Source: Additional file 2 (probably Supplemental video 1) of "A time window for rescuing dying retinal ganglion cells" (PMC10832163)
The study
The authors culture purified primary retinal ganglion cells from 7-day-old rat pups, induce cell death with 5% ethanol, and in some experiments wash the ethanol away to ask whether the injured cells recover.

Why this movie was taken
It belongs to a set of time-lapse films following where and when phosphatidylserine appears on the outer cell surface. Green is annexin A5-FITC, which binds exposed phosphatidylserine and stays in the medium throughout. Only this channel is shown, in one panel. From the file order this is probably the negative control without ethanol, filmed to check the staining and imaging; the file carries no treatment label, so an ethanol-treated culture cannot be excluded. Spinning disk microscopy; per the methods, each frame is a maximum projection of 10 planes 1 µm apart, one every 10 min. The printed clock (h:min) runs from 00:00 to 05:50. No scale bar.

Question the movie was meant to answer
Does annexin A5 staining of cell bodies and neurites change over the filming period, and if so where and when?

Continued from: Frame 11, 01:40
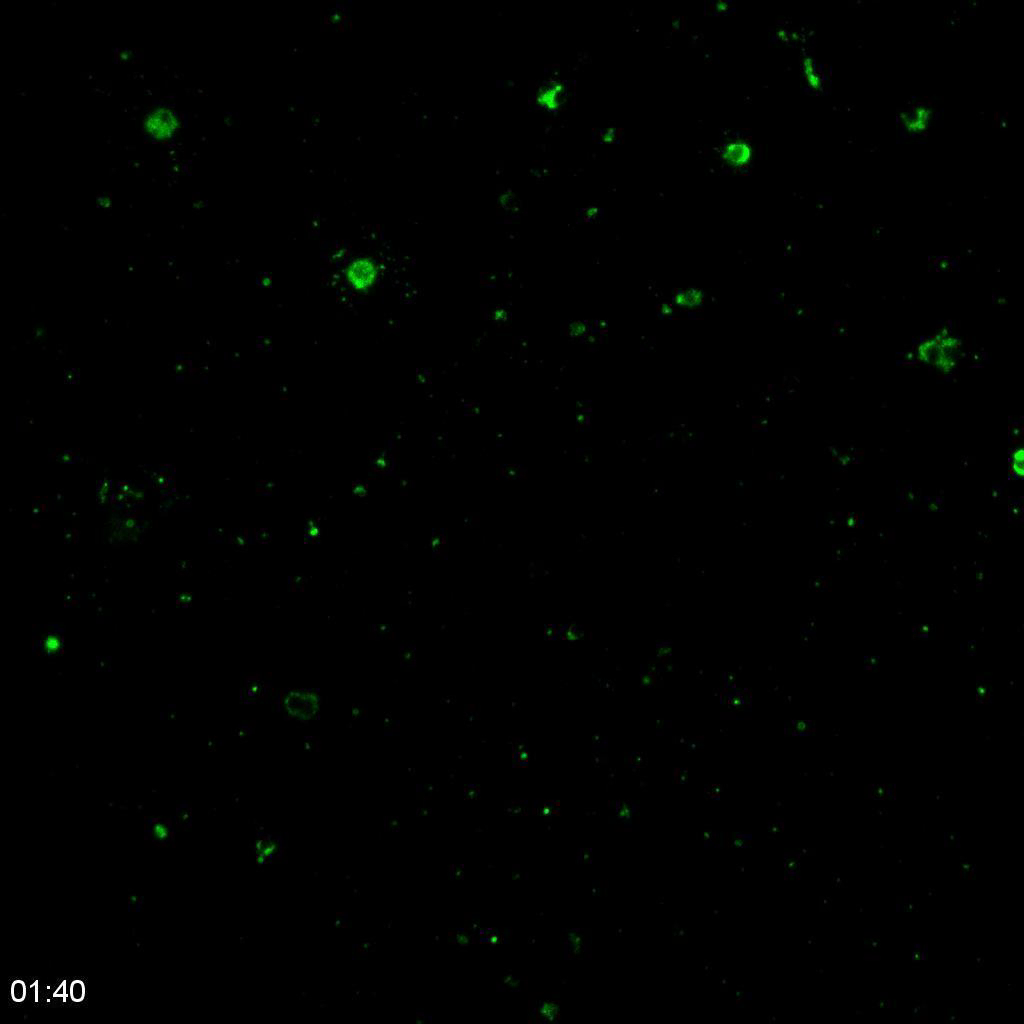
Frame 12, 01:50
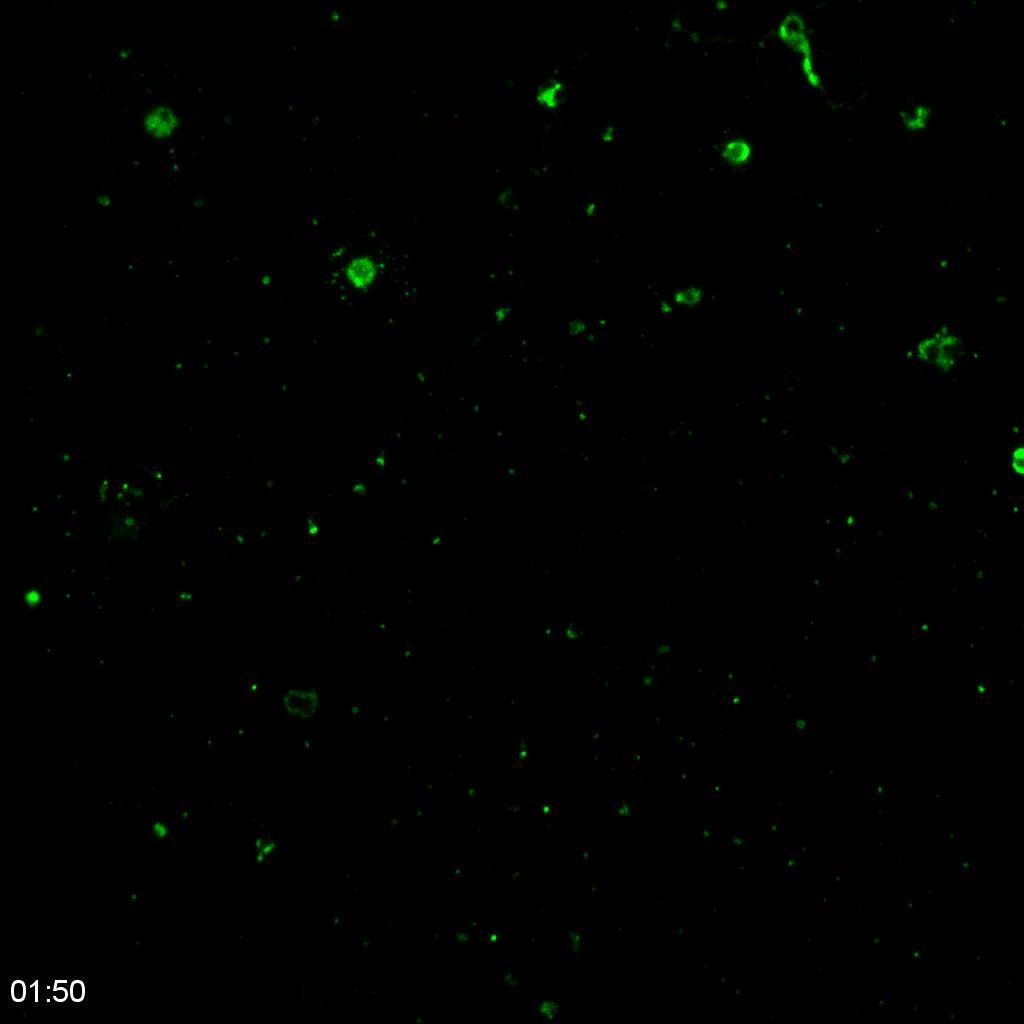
A neuron near the upper right now loses membrane asymmetry, the first clear new exposure in the film. Where only a few puncta and an elongated clump lay ten minutes ago, a soma-sized ring binds annexin A5, and the clump now joins it like a thick process. Faint, thin neurites are outlined on both sides, so soma and neurites became positive within one interval and their order cannot be resolved. Scrambling after caspase activation or calcium overload could do this so fast. The rim with a dark centre suggests annexin mainly on the plasma membrane, but a leaky membrane is not excluded.

Several of the older puncta lie within the outline of this soma, and others lie along one neurite. Some puncta I had called probable debris may therefore have been early local exposure on this cell, although debris stuck to it would look the same. The faint processes make a drifting corpse unlikely.

The other established bodies and the patch at the left are essentially unchanged, and the loose body keeps drifting. One isolated death could occur spontaneously in an untreated culture.

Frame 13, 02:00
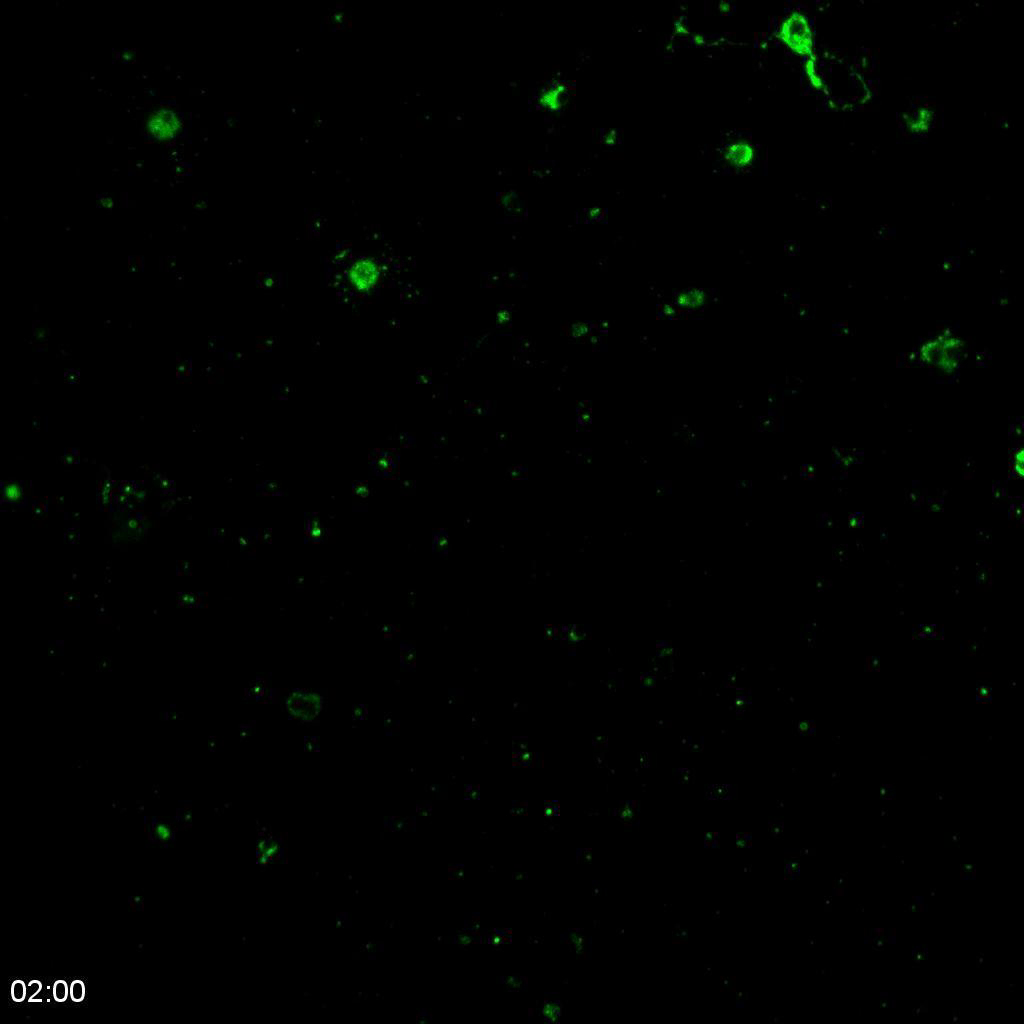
The neuron that lost membrane asymmetry is still gaining surface annexin A5, now along its neurites as well as its soma. The soma ring has become broader, brighter and more mottled. The barely visible processes now stand out as beaded lines, one running to the older puncta and the other curving into a loop beyond the thick process. Continued gain fits scrambling that outpaces flippase retrieval, with annexin binding catching up. The soma brightened before these thin neurites did, but they carry less membrane and were already faintly positive, so a wave outward from the soma is not established. The beads could be swellings of a degenerating neurite or patches of exposed phosphatidylserine; annexin alone cannot separate them.

The linked rise of soma and processes supports one attached, dying neuron. No second neuron follows, the settled bodies and left patch are essentially unchanged, and the loose body drifts about three soma diameters. An isolated death still fits an untreated culture.

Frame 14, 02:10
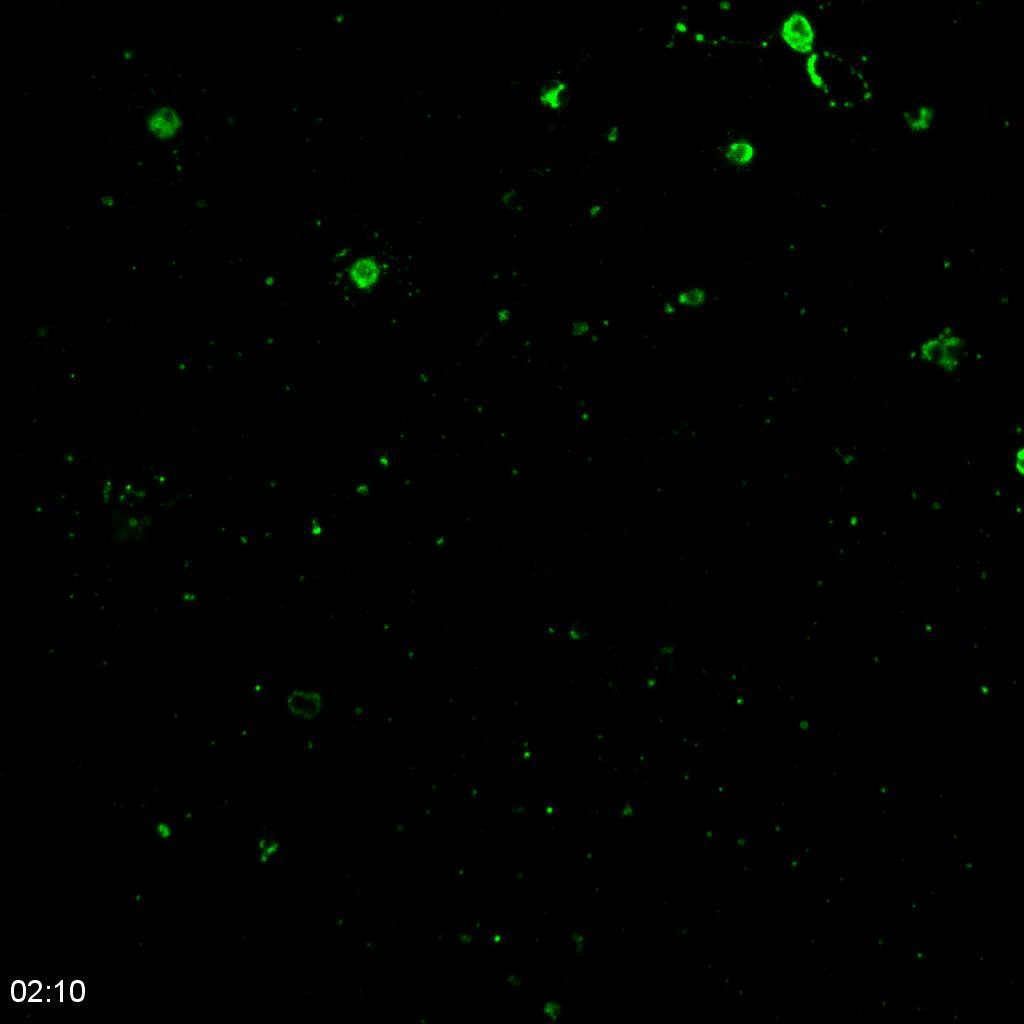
The dying neuron's neurites are now breaking up. At 02:00 the loop beyond the thick process was a nearly continuous beaded line; ten minutes later it is a row of separate annexin-positive beads along the same path, and the neurite leading to the older puncta is also more dotted. This favours swelling and fragmentation over stable patches of exposed phosphatidylserine, though thin, weakly stained bridges could persist. In other degenerating axons, calcium-activated calpains and caspases dismantle the cytoskeleton, letting the membrane pearl; that is probably happening here. The soma rounds into a smoother oval ring, and a dark gap opens between it and the thick process, consistent with retraction or severing.

Exposure was visible before fragmentation in this cell. The beads resemble the scattered puncta elsewhere, so some of those may be remnants of earlier neurite breakdown.

No second soma becomes positive. In the left patch, however, a faint second round body, about a third of a soma across, is now visible beside the first, where there was only a trace at 02:00. It could be a bleb or vesicle starting to bind annexin, or a particle that has settled there. The loose body has left the imaged volume.

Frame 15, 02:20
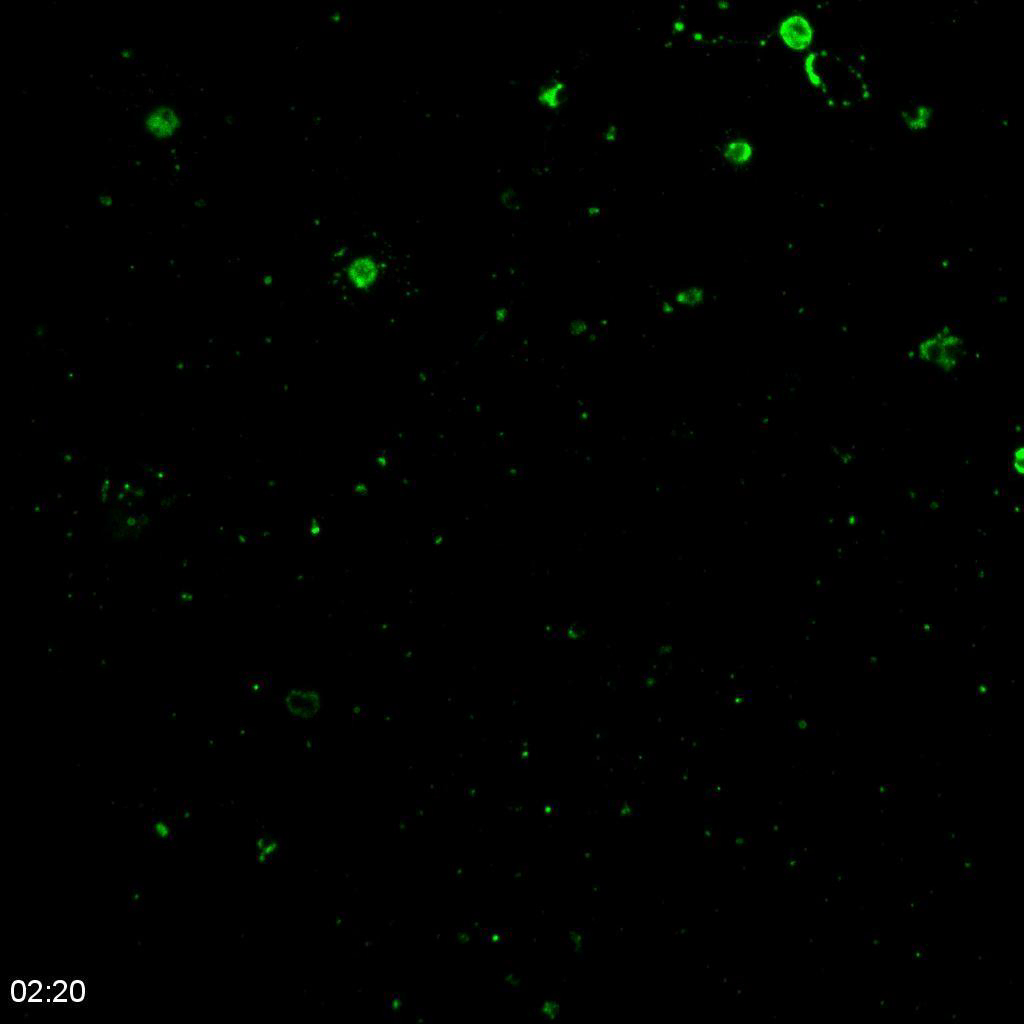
The dying neuron's soma continues to round up while its broken neurites stay where they fragmented. The oval ring of ten minutes ago is now nearly circular, and the thick process remains separated from it by a dark gap. Rounding probably reflects loss of cytoskeletal support and of tension from the neurites; the soma's profile becomes slightly smaller, so osmotic swelling is unlikely to drive it. The beads keep their spacing along the former loop, so these fragments are probably still held by the substrate or by thin, weakly stained bridges. The fast phase of exposure and beading seems to be over: the soma gains no more annexin A5, most beads hold their level, and only the loop's far end still brightens a little.

No second soma becomes positive, so death has not visibly spread to neighbours. The faint second round body in the left patch remains in this frame without a clear further gain. A small annexin-positive particle appears near the lower edge; with no soma or neurite outlined there, it is more likely a drifting fragment than new exposure. One isolated death still fits an untreated culture.

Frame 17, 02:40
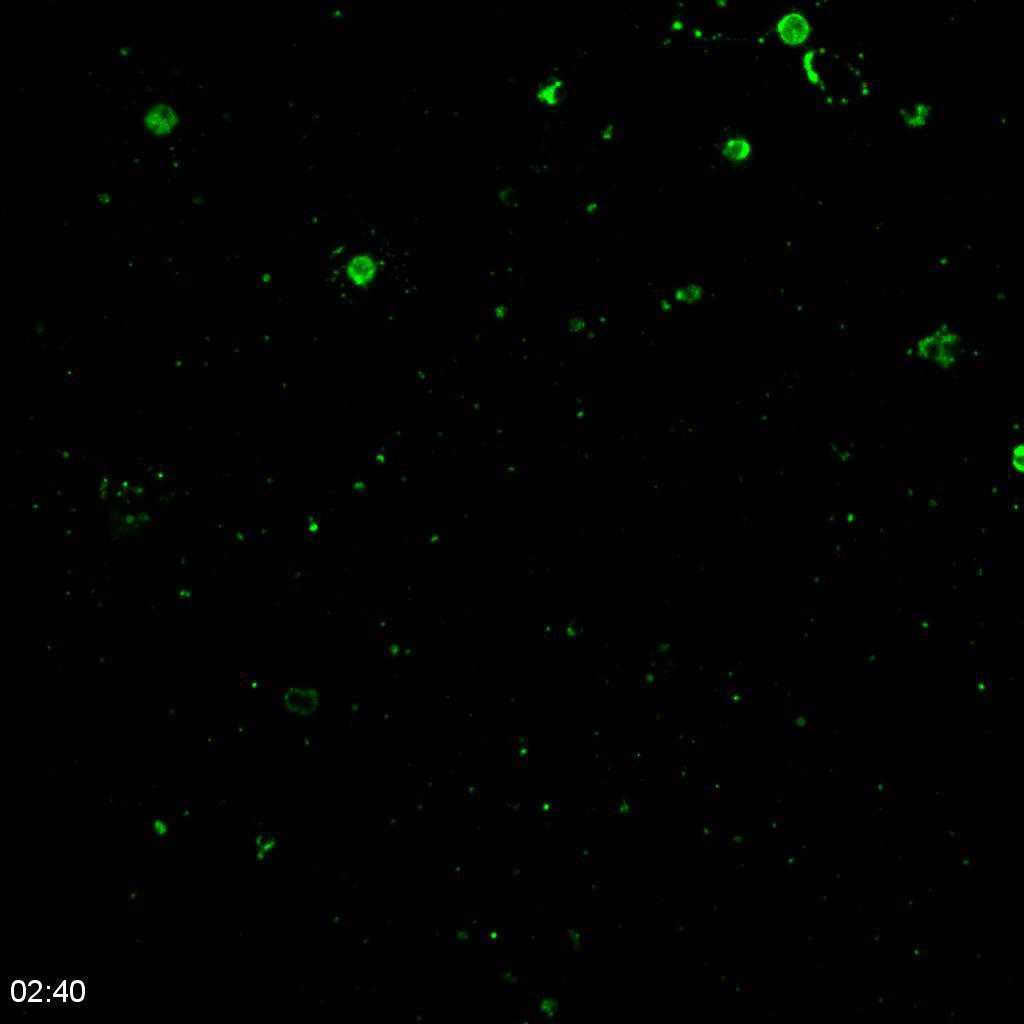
The dead neuron's soma now slowly loses annexin A5 signal. It stays a smooth, nearly circular ring, but its total staining falls by about a sixth over these twenty minutes while its neurite beads and the long-stained bodies hold or gain a little. Bleaching or a general focus change would dim those too. The soma may be shedding stained membrane, or rounding up so far that its upper part leaves the imaged depth. It does not visibly swell, collapse or bleb, so there is no sign of rupture. The unmoving beads show that the fragments remain anchored to the substrate or to one another; with no phagocytes expected in a purified culture, they could persist as puncta.

At the left patch the second round body has roughly doubled in brightness since 02:20 and keeps its place beside the first. A settled fragment would arrive already stained, so a bleb or vesicle gradually exposing phosphatidylserine, or letting annexin in, is now more likely.

The particle near the lower edge is gone by 02:30, as expected for a drifting fragment. At 02:40 a similar one lies beside an older punctum near the middle of the field; it may be the same fragment resettled. No other soma or neurite turns positive, which is still compatible with an untreated culture.

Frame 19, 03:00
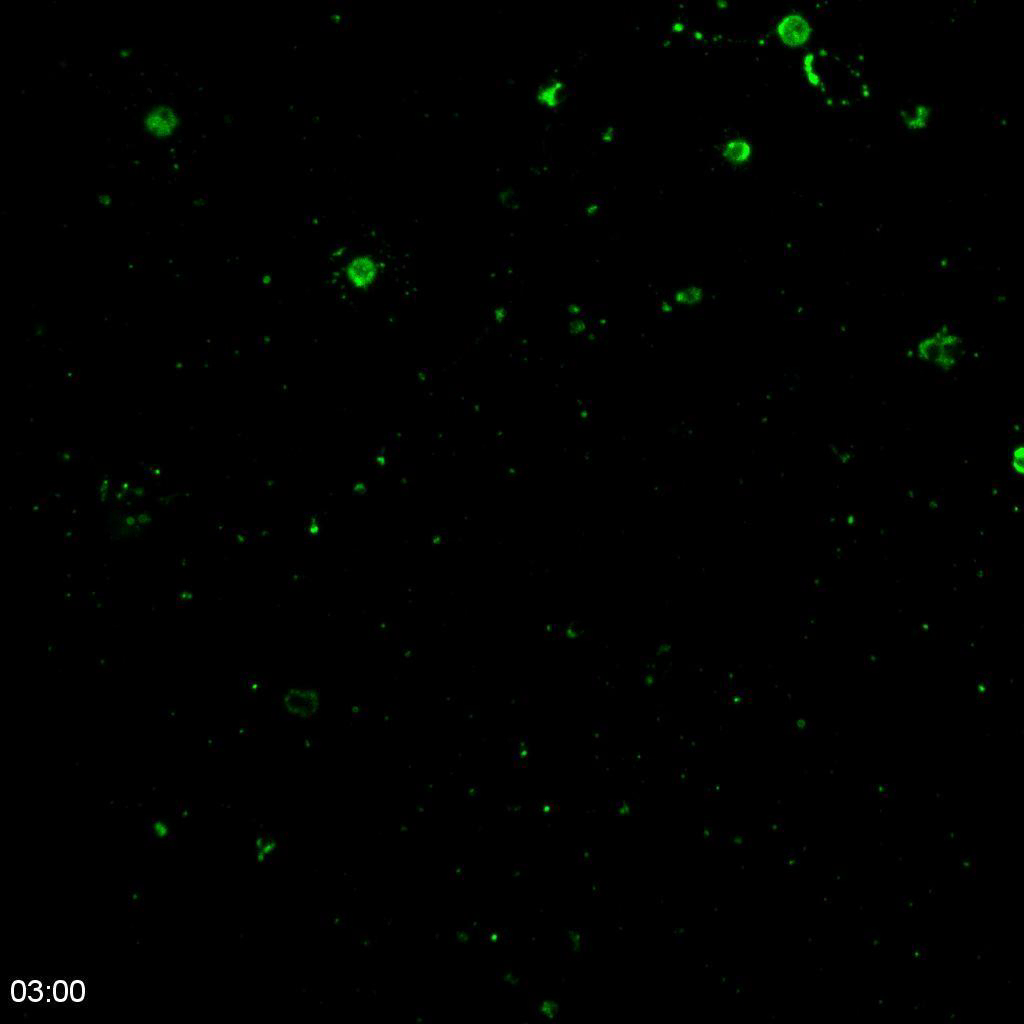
The left patch holds the only new exposure that is still advancing: its second round body is a little brighter again at 02:50 and 03:00 and stays fixed beside the first. The cell-sized haze around the two bodies does not rise with them, so the gain is local, probably a bleb or vesicle on a damaged cell or remnant rather than a whole membrane losing asymmetry.

Near the middle of the culture, a barely visible annexin A5 line runs diagonally between two older puncta. It has lain there at about the same faint level since the start, so those puncta may sit on a neurite or a neurite remnant, with stable, low exposure rather than exposure beginning now.

The dead neuron's soma dims further while its beads hold their level, and it keeps a circular outline. Its severed thick process looks more lobed, perhaps beading later than the thinner neurites because it is wider.

The particle I suggested had resettled at 02:40 had only paused or been passing: it moves about six soma diameters per interval, ending beside a mottled body, so it is a drifting fragment. No other soma has visibly lost asymmetry.

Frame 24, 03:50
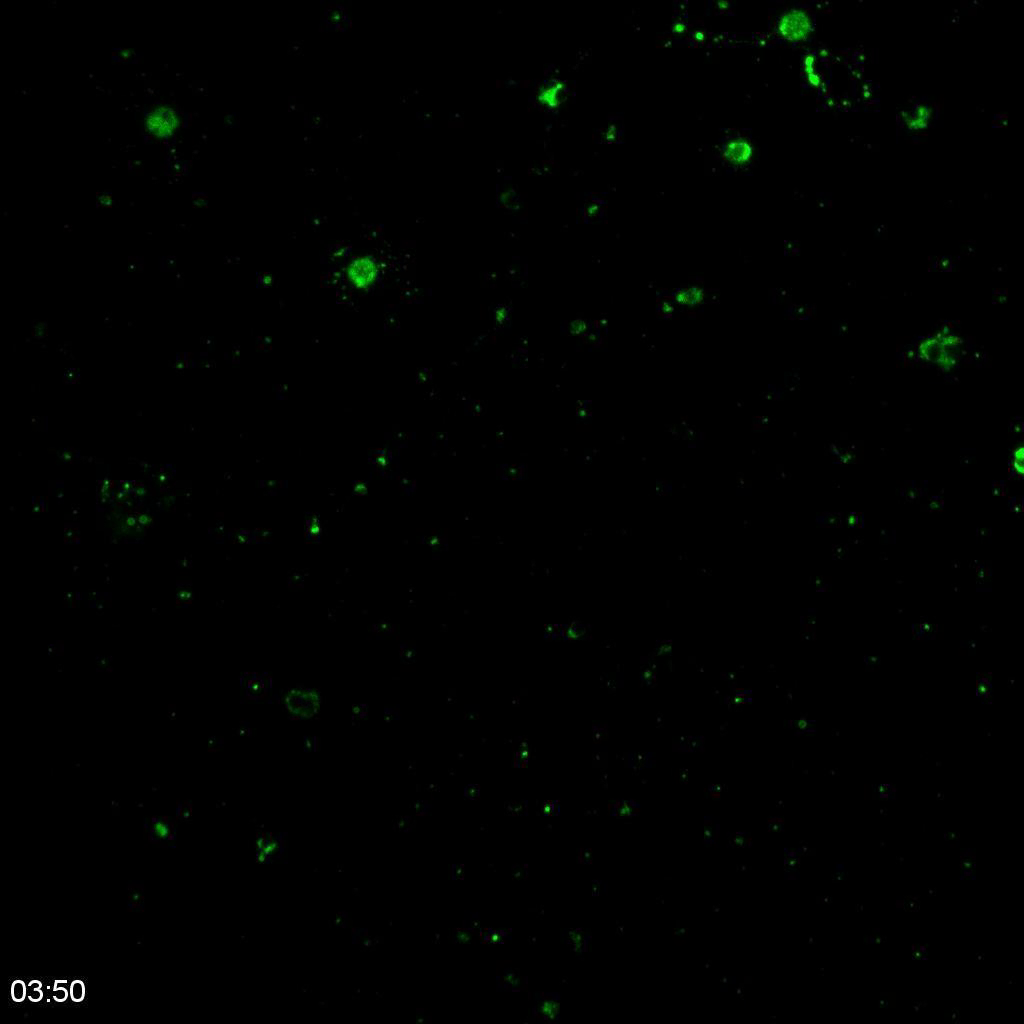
The dead neuron's soma fades and softens over these fifty minutes. Its total annexin A5 signal falls by about a fifth and then levels off from 03:30, its crisp rim becomes a mottled disc, and it moves by about a sixth of its diameter away from the severed process, while its beads stay anchored and bright. The soma is probably less firmly attached now that its neurites have broken, and may be lifting partly out of the imaged depth; shed membrane could also contribute. The thick process keeps its lobed form without breaking into separate beads.

The left patch's second round body gains about another third and now matches or exceeds the first, without moving or spreading. This continued, slow rise favours a bleb or vesicle on a damaged cell over a fragment that settled. The faint line near the middle stays at the edge of visibility, as weakly stained remnants or stable, low exposure would.

The drifting fragment leaves the mottled body by 03:10 and is then lost, confirming it never belonged to that cell. A second one crosses the field from the lower right between 03:10 and 03:40. No new soma or neurite turns positive, which still fits an untreated culture.

